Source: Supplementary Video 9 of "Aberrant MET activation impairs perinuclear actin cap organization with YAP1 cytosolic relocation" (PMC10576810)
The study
The authors use LoVo human colorectal cancer cells, which naturally carry an uncleaved, constitutively active MET receptor (called MET+), and compare them with LoVo cells in which MET was knocked out by CRISPR/Cas9 (MET-KO). They examine the actin cytoskeleton, nuclear shape, cell movement and the mechanosensitive regulator YAP1.

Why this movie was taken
It is part of a test of how cells behave without a stiff surface to attach to. MET+ cells were seeded over a layer of 0.6% agar, which prevents adhesion, and imaged on an IncuCyte platform starting the day after seeding. A companion movie shows MET-KO cells under the same conditions. This is a single panel of label-free, greyscale transmitted-light images with no fluorescent marker. Images were taken every 4 h; the printed clock runs from 0d 0h 0m to 6d 20h 0m (the supplement states 7 days and 16 h in total). The field is 1.75 x 1.29 mm; scale bar 400 µm.

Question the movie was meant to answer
What do MET+ cells do over several days when kept in suspension over soft agar?

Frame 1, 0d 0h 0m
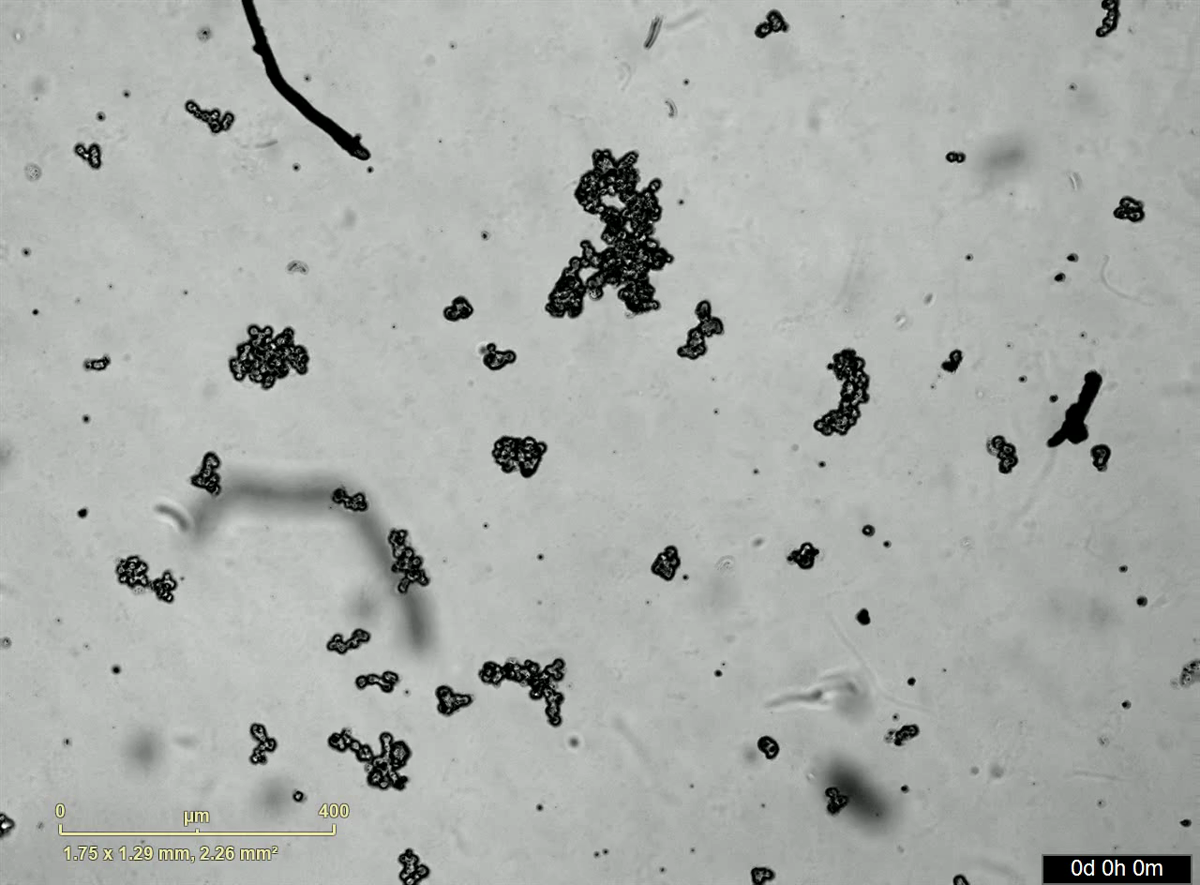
These LoVo colorectal cancer cells have lost the stiff surface on which an epithelial cell normally builds integrin adhesions and actin stress fibres. In many epithelia, that loss triggers anoikis, the death of detached cells, and lowers YAP1 activity. These cells carry MET, a receptor tyrosine kinase normally switched on by HGF. LoVo cells are known to lack functional furin, so their MET stays uncleaved, and here it signals constitutively. In other systems, MET drives survival, proliferation and motility through the PI3K-AKT and RAS-MAPK pathways and actin remodelling. The experiment asks what such cells do over days when the agar leaves them mainly each other to hold on to.

A day after seeding, the cells are rounded, with no spread lamellae, as expected without adhesion. Most already sit in groups, from pairs and short chains to a branched aggregate about 240 µm long. Contacts are still loose: individual cells bulge from the cluster edges, and gaps remain inside the largest aggregate, so tension across cell-cell junctions, probably cadherin-based, has not yet rounded the groups into spheroids. One frame cannot separate collisions from division or incomplete dissociation at seeding. The scattered small dark bodies may be dead cells or fragments; the long dark fibres are not cells.

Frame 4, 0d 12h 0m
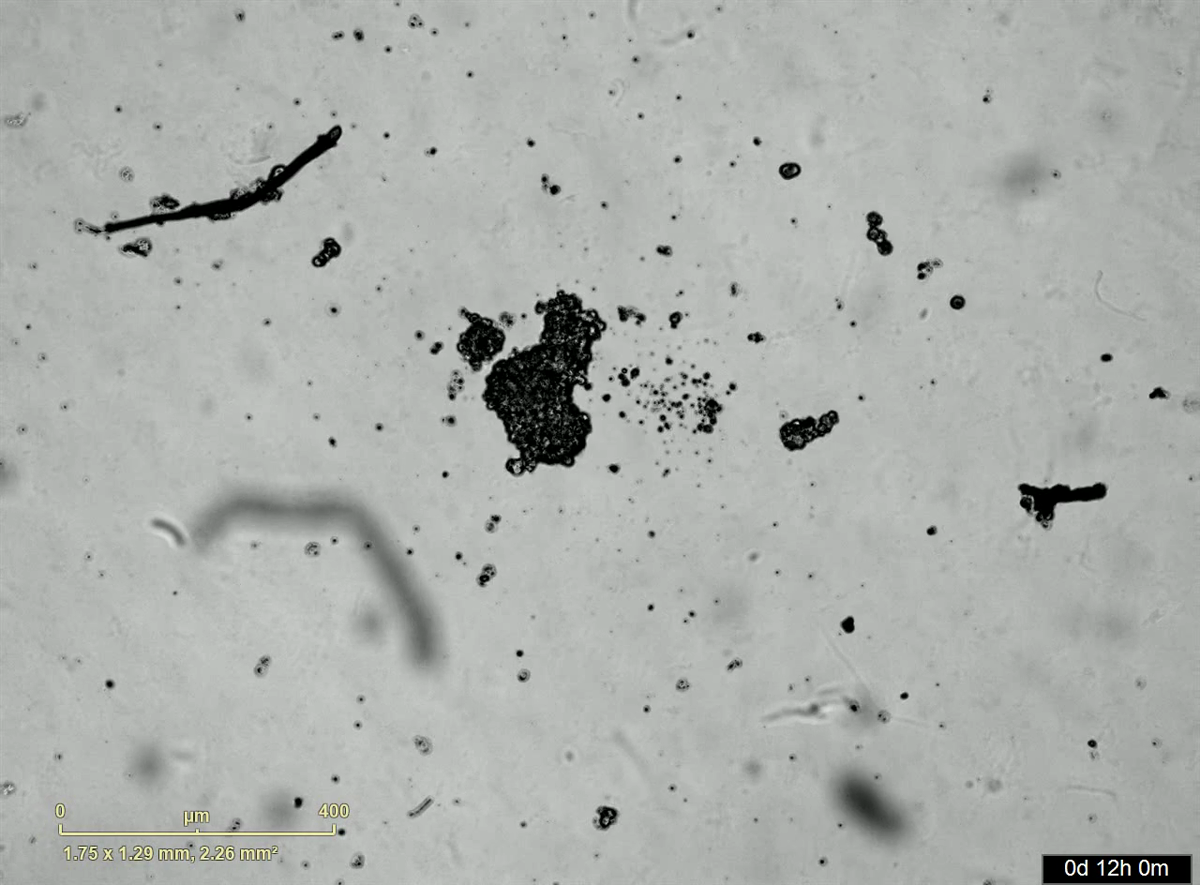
The MET+ cells have moved from loose grouping to compaction: scattered clusters became one dominant cohesive aggregate, which then pulled itself tighter. By 4 h, several groups were joined in a branched, chain-like assembly nearly 500 µm long. By 8 h it was a dense, lobed mass about 290 µm long, its gaps largely closed and single cells harder to pick out. By 12 h it was thicker and stubbier, though still irregular.

The gathering need not be crawling. Inert fibres also shifted, so medium flow or settling probably brought clusters together or carried some out of view. Sticking and tightening, however, are cell properties: cadherin junctions probably hold the cells while cortical actomyosin shrinks the free surface. MET may support this, but the movie alone cannot show that.

Small dark particles now collect beside the aggregate, probably dead cells or fragments shed or swept there, so survival is not uniform.

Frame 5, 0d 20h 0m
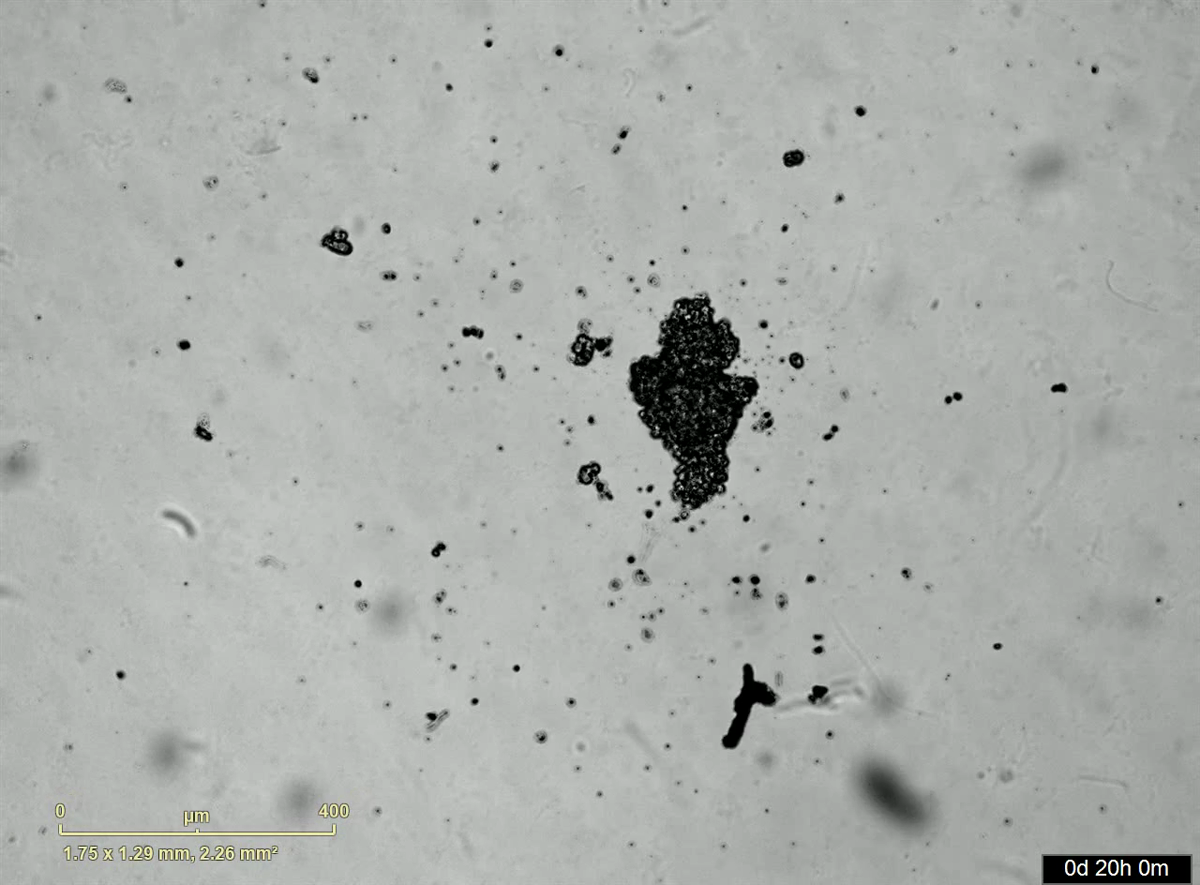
The MET+ aggregate is still gathering cells faster than it rounds up. It now spans about 305 by 185 µm, against roughly 270 by 175 µm at 12 h, and has several blunt lobes. The compact cluster beside it and the short multicellular group farther off are no longer seen as separate bodies. They probably docked onto the mass, though drift out of view is possible because the inert fibres moved again. Division alone is unlikely to add such lobes in 8 h.

The core is dense, but cells in the narrow lower lobe remain individually outlined, as expected if that lobe joined recently and its junctions have not yet tightened. Aggregates in other systems fuse like slow liquids, rounding as cells exchange neighbours. Here the persistent lobes suggest that such rearrangement is slow.

The aggregate now sits over the place where the debris patch lay at 12 h, so the patch is probably hidden beneath it rather than gone. Scattered small bodies remain around the mass. Neither observation says much about new death.

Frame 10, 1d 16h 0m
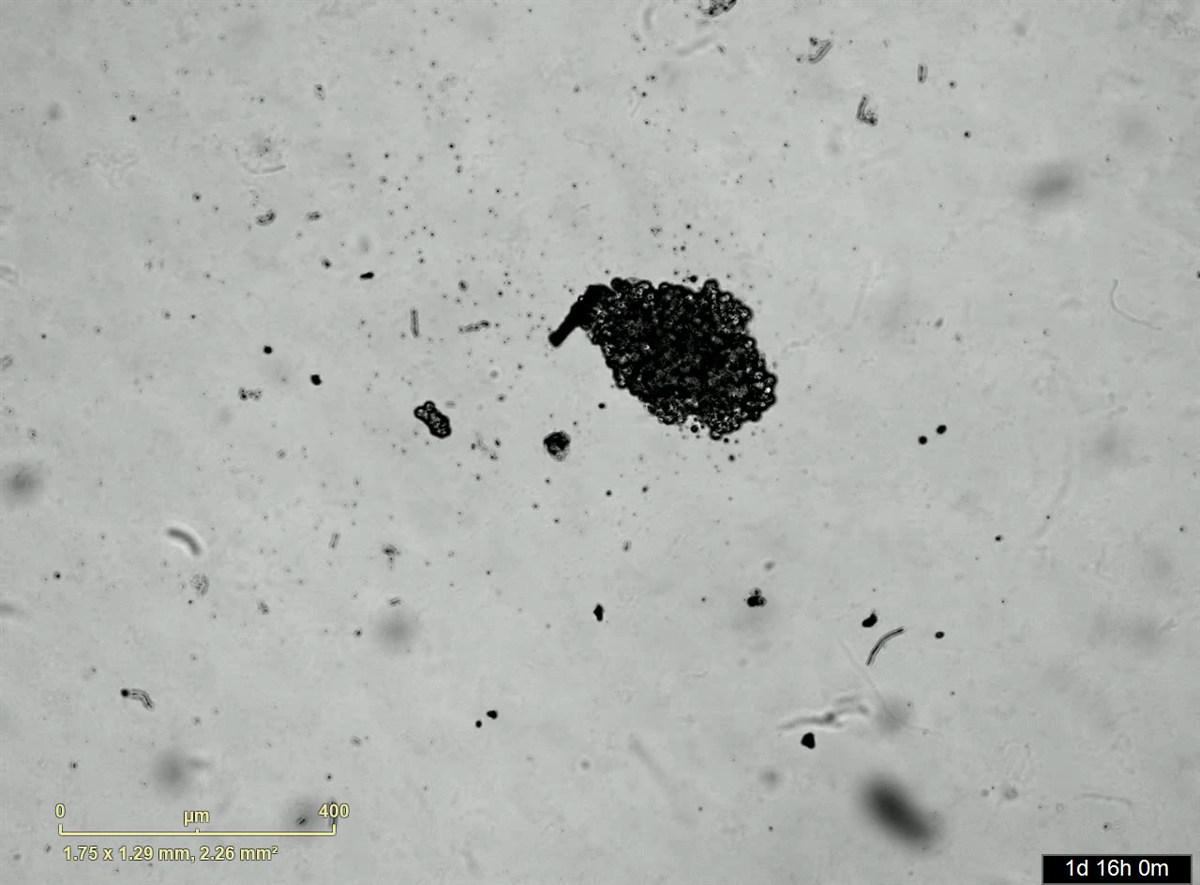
The MET+ aggregate holds together as one body and has begun to round up: the lobes of 20 h have mostly filled in, leaving a fuller oval of about 300 by 200 µm whose outline covers nearly 40 percent more area. Neighbour exchange driven by junctional and cortical tension probably smooths it, while division and docking of nearby clusters add bulk. Its excursion toward the field edge and back looks passive, yet the lobes stayed attached throughout, so cell-cell adhesion withstands this motion. The mass also picked up a short inert fibre by 1d 12h, which turned with it. A longer fibre that passed through at 1d 8h already carried small rounded cells along its length.

Away from the mass, a cluster of about four rounded cells lengthened into a short chain and its outline grew by roughly a third, with no body seen joining it. That favours division without anchorage, which MET could support, although cell rearrangement could exaggerate the gain.

The patch of small particles lay uncovered while the mass was away and is hidden again now that it has returned. It therefore marks where the mass usually rests and does not record fresh death.

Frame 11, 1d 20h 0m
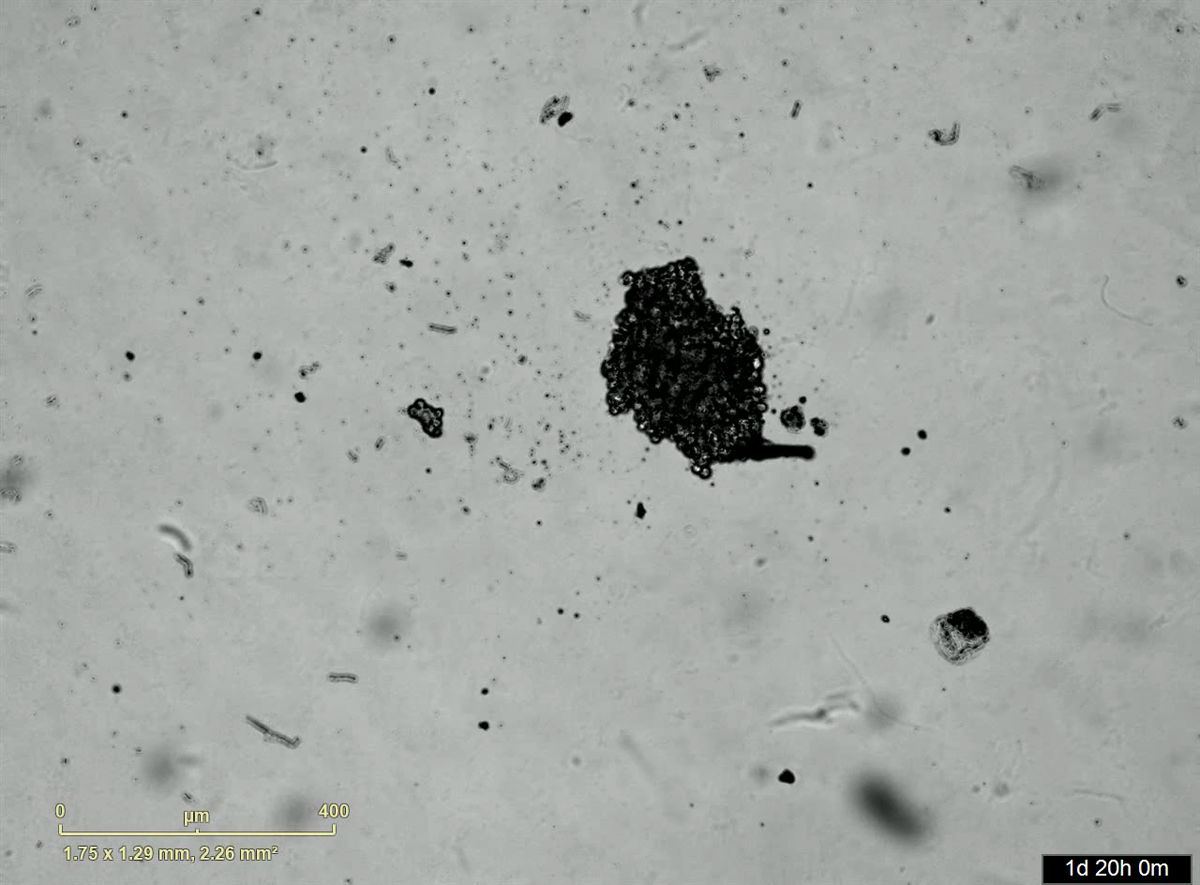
The MET+ aggregate stays cohesive and gains bulk without becoming smoother. Its attached fibre has swung from one side to the other, so cells and fibre turned together, probably passively in moving medium. Despite that turning, the mass shows no break-up, consistent with junctions strong enough to carry the load. The silhouette is now about 315 by 220 µm, roughly 13 percent larger in area than 4 h ago. Division or docking could contribute, but a new viewing angle could account for part of it.

A blunt, squared lobe and a shouldered edge are now visible. Even so, the body fills its convex envelope as completely as at 1d 16h although it is seen from a different side, so the earlier filling-in of lobes was probably real. Tension has not yet made a smooth spheroid, and rounded cells still bulge from the rim.

The small isolated cluster also holds together, and its outline is slightly larger again. Over one interval that is weak evidence, but it continues the trend expected from division. Two small bodies lie beside the aggregate without having visibly joined it, and could be loose cells, arriving clusters or shed material. The larger, partly translucent body farther off is probably drifting debris.

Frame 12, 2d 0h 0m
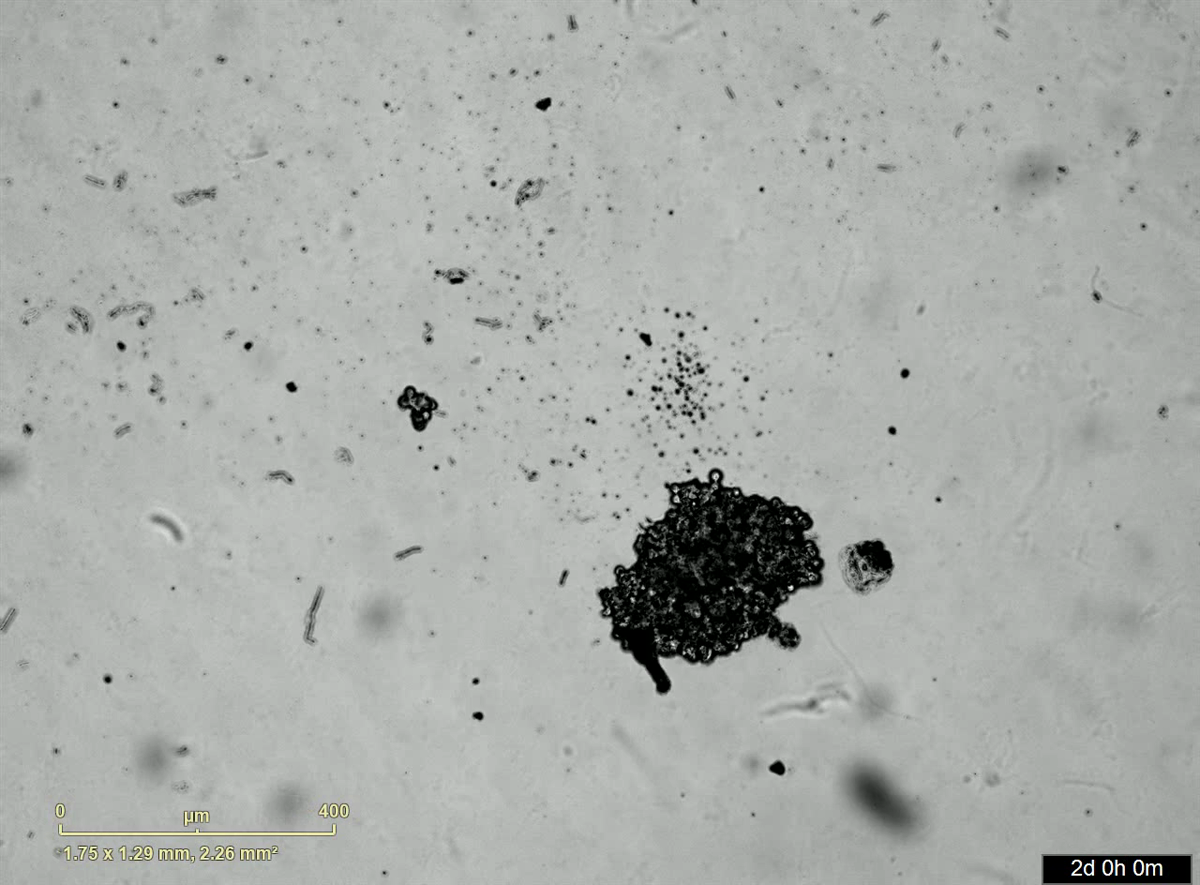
The MET+ aggregate is still gaining bulk while staying in one piece, and it has probably captured neighbours. A small bud of cells now hangs from its edge by a narrow neck, on the same side of the attached fibre where the two small bodies lay at 1d 20h, and those bodies are no longer seen separately. They were therefore probably arriving clusters, with cadherin contacts just forming at the neck. The mass now spans about 335 by 250 µm, with an outline roughly 15 percent larger. Docking explains only part of that; division or a new orientation could supply the rest, since cells and fibre turned together again.

Scalloped rim cells, one protruding almost as a full sphere, show that surface tension has not smoothed the edge.

The aggregate drifted some 300 µm, exposing a patch of particles where it had rested. They are mostly smaller than intact cells, so probably fragments of dying cells that settled or were shed there.

The isolated cluster remains cohesive and is again about 15 percent larger in outline, with more rounded cells at its edge. Nothing was seen joining it, so cells there are probably dividing without a surface or a large aggregate to support them.

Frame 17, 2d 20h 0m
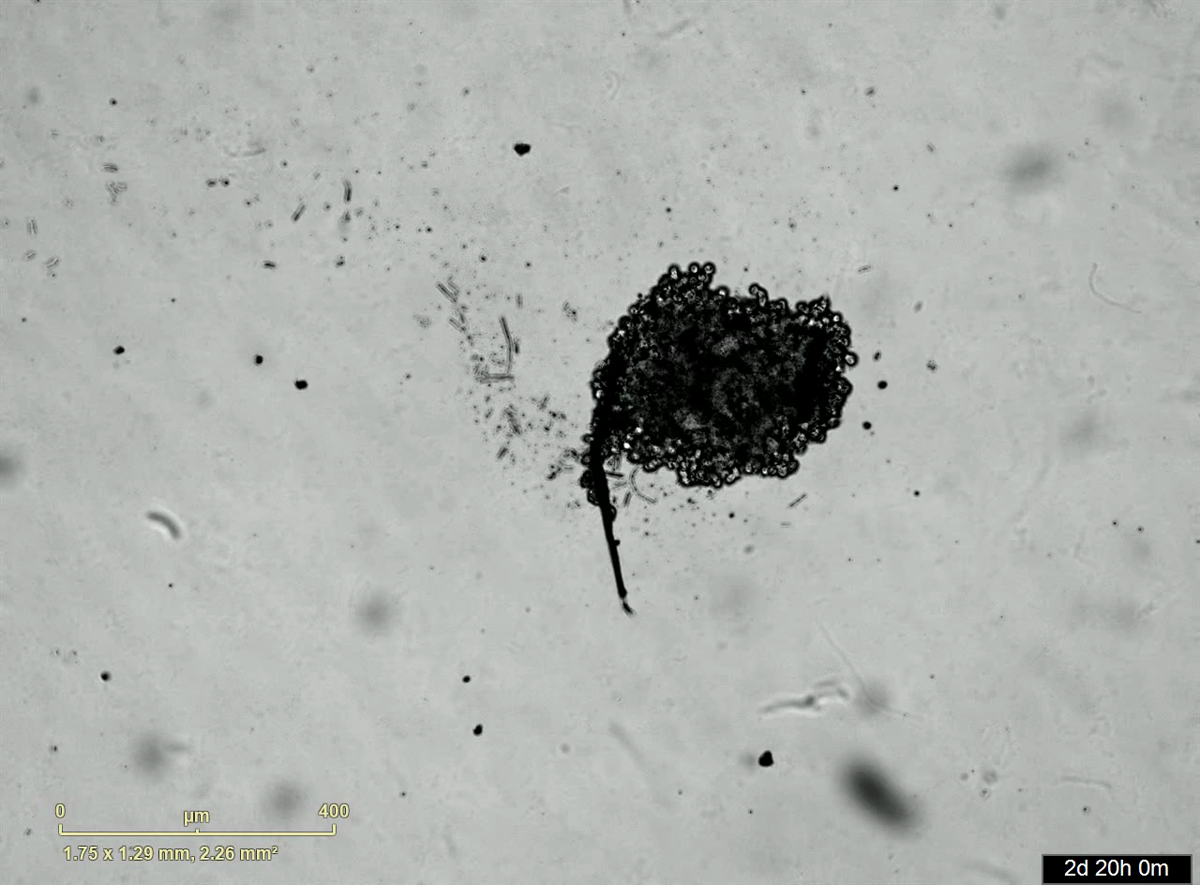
The MET+ aggregate remains one viable-looking body and is building mass, partly by sticking to whatever it meets. Its silhouette is now about 385 by 325 µm without the fibre, and its outline rose at every 4 h step, by about 60 percent in 20 h. A gain that persists while the mass turns through many angles is hard to explain by viewing angle alone. The captured pieces look too small to explain all of it, so division within the mass probably contributes, which fits MET-driven growth without anchorage.

The first fibre stopped projecting at 2d 4h and now lies as a dark bar inside one end, so cells have enclosed it. The isolated cluster kept enlarging, stayed separate until 2d 12h and was gone by 16h, when a ragged clump hung from the aggregate, so it probably docked. The translucent body also probably became attached, around 8h. A long fibre drifted in at 16h already carrying rounded cells and now lies along the aggregate's flank. Its cells may be adhering to a rare solid support, but none has visibly spread.

The rim remains beaded with round cells, so growth and capture still outpace smoothing.

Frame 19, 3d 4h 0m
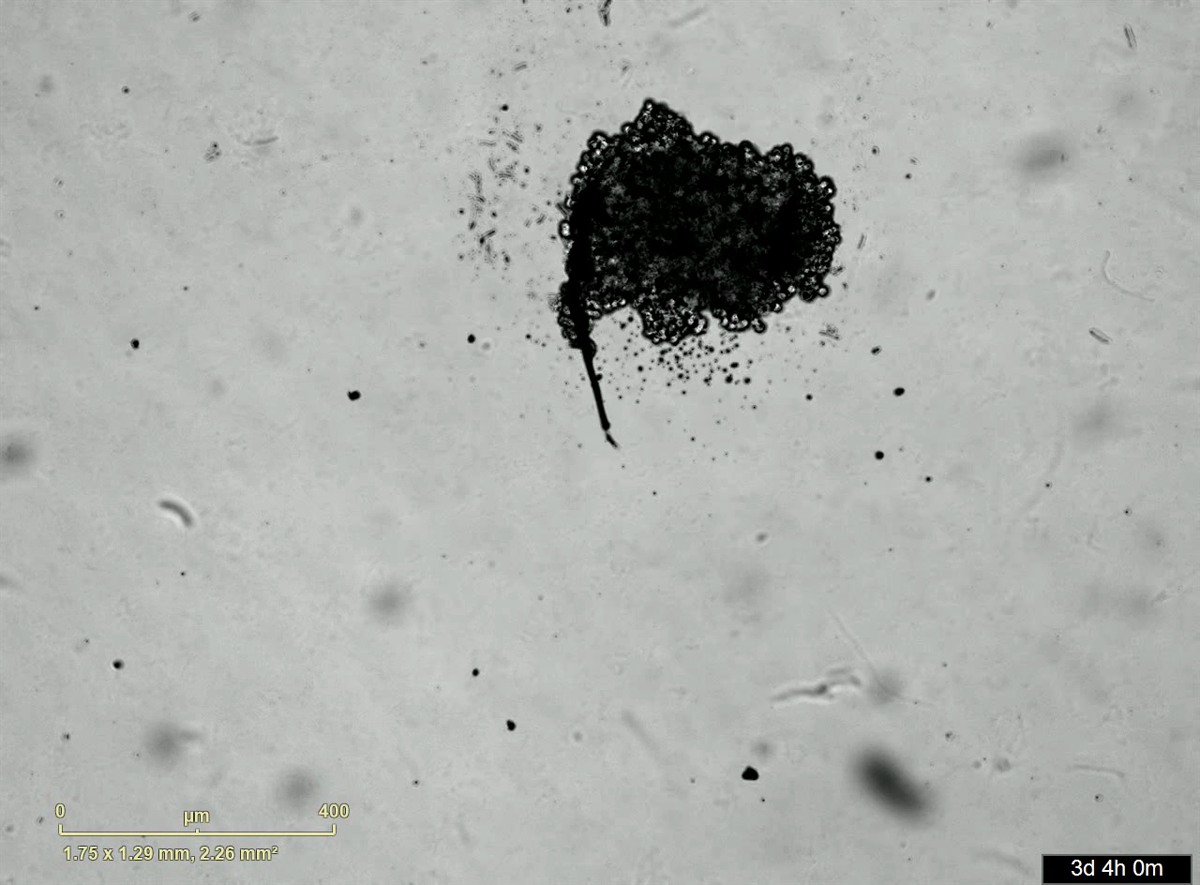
The MET+ aggregate is still thriving as one cohesive body, and the extra bulk looks increasingly like real tissue rather than just flattening. Its outline is about 12 percent larger than at 2d 20h, near 0.11 mm², having risen by similar small steps at 3d 0h and now. Its centre also passes less light. That suggests more cell layers, most simply from division without anchorage plus compaction, although a new orientation or packed dead cells would also darken it, and the dark bar at the end away from the long fibre is probably the buried first fibre rather than dense tissue.

Cells and fibre swung through about 70 degrees by 3d 0h and back again without separating, so adhesion holds against this probably passive motion. The cuff remains rounded and unspread on the fibre. A bud about 90 µm wide now projects from the nearby edge; a small clump seen beside the fibre at 3d 0h may have joined there, but it is too small to account for the bud.

Small round particles appear where the mass lay at 3d 0h. They are probably uncovered or shed death products, so survival is not universal.

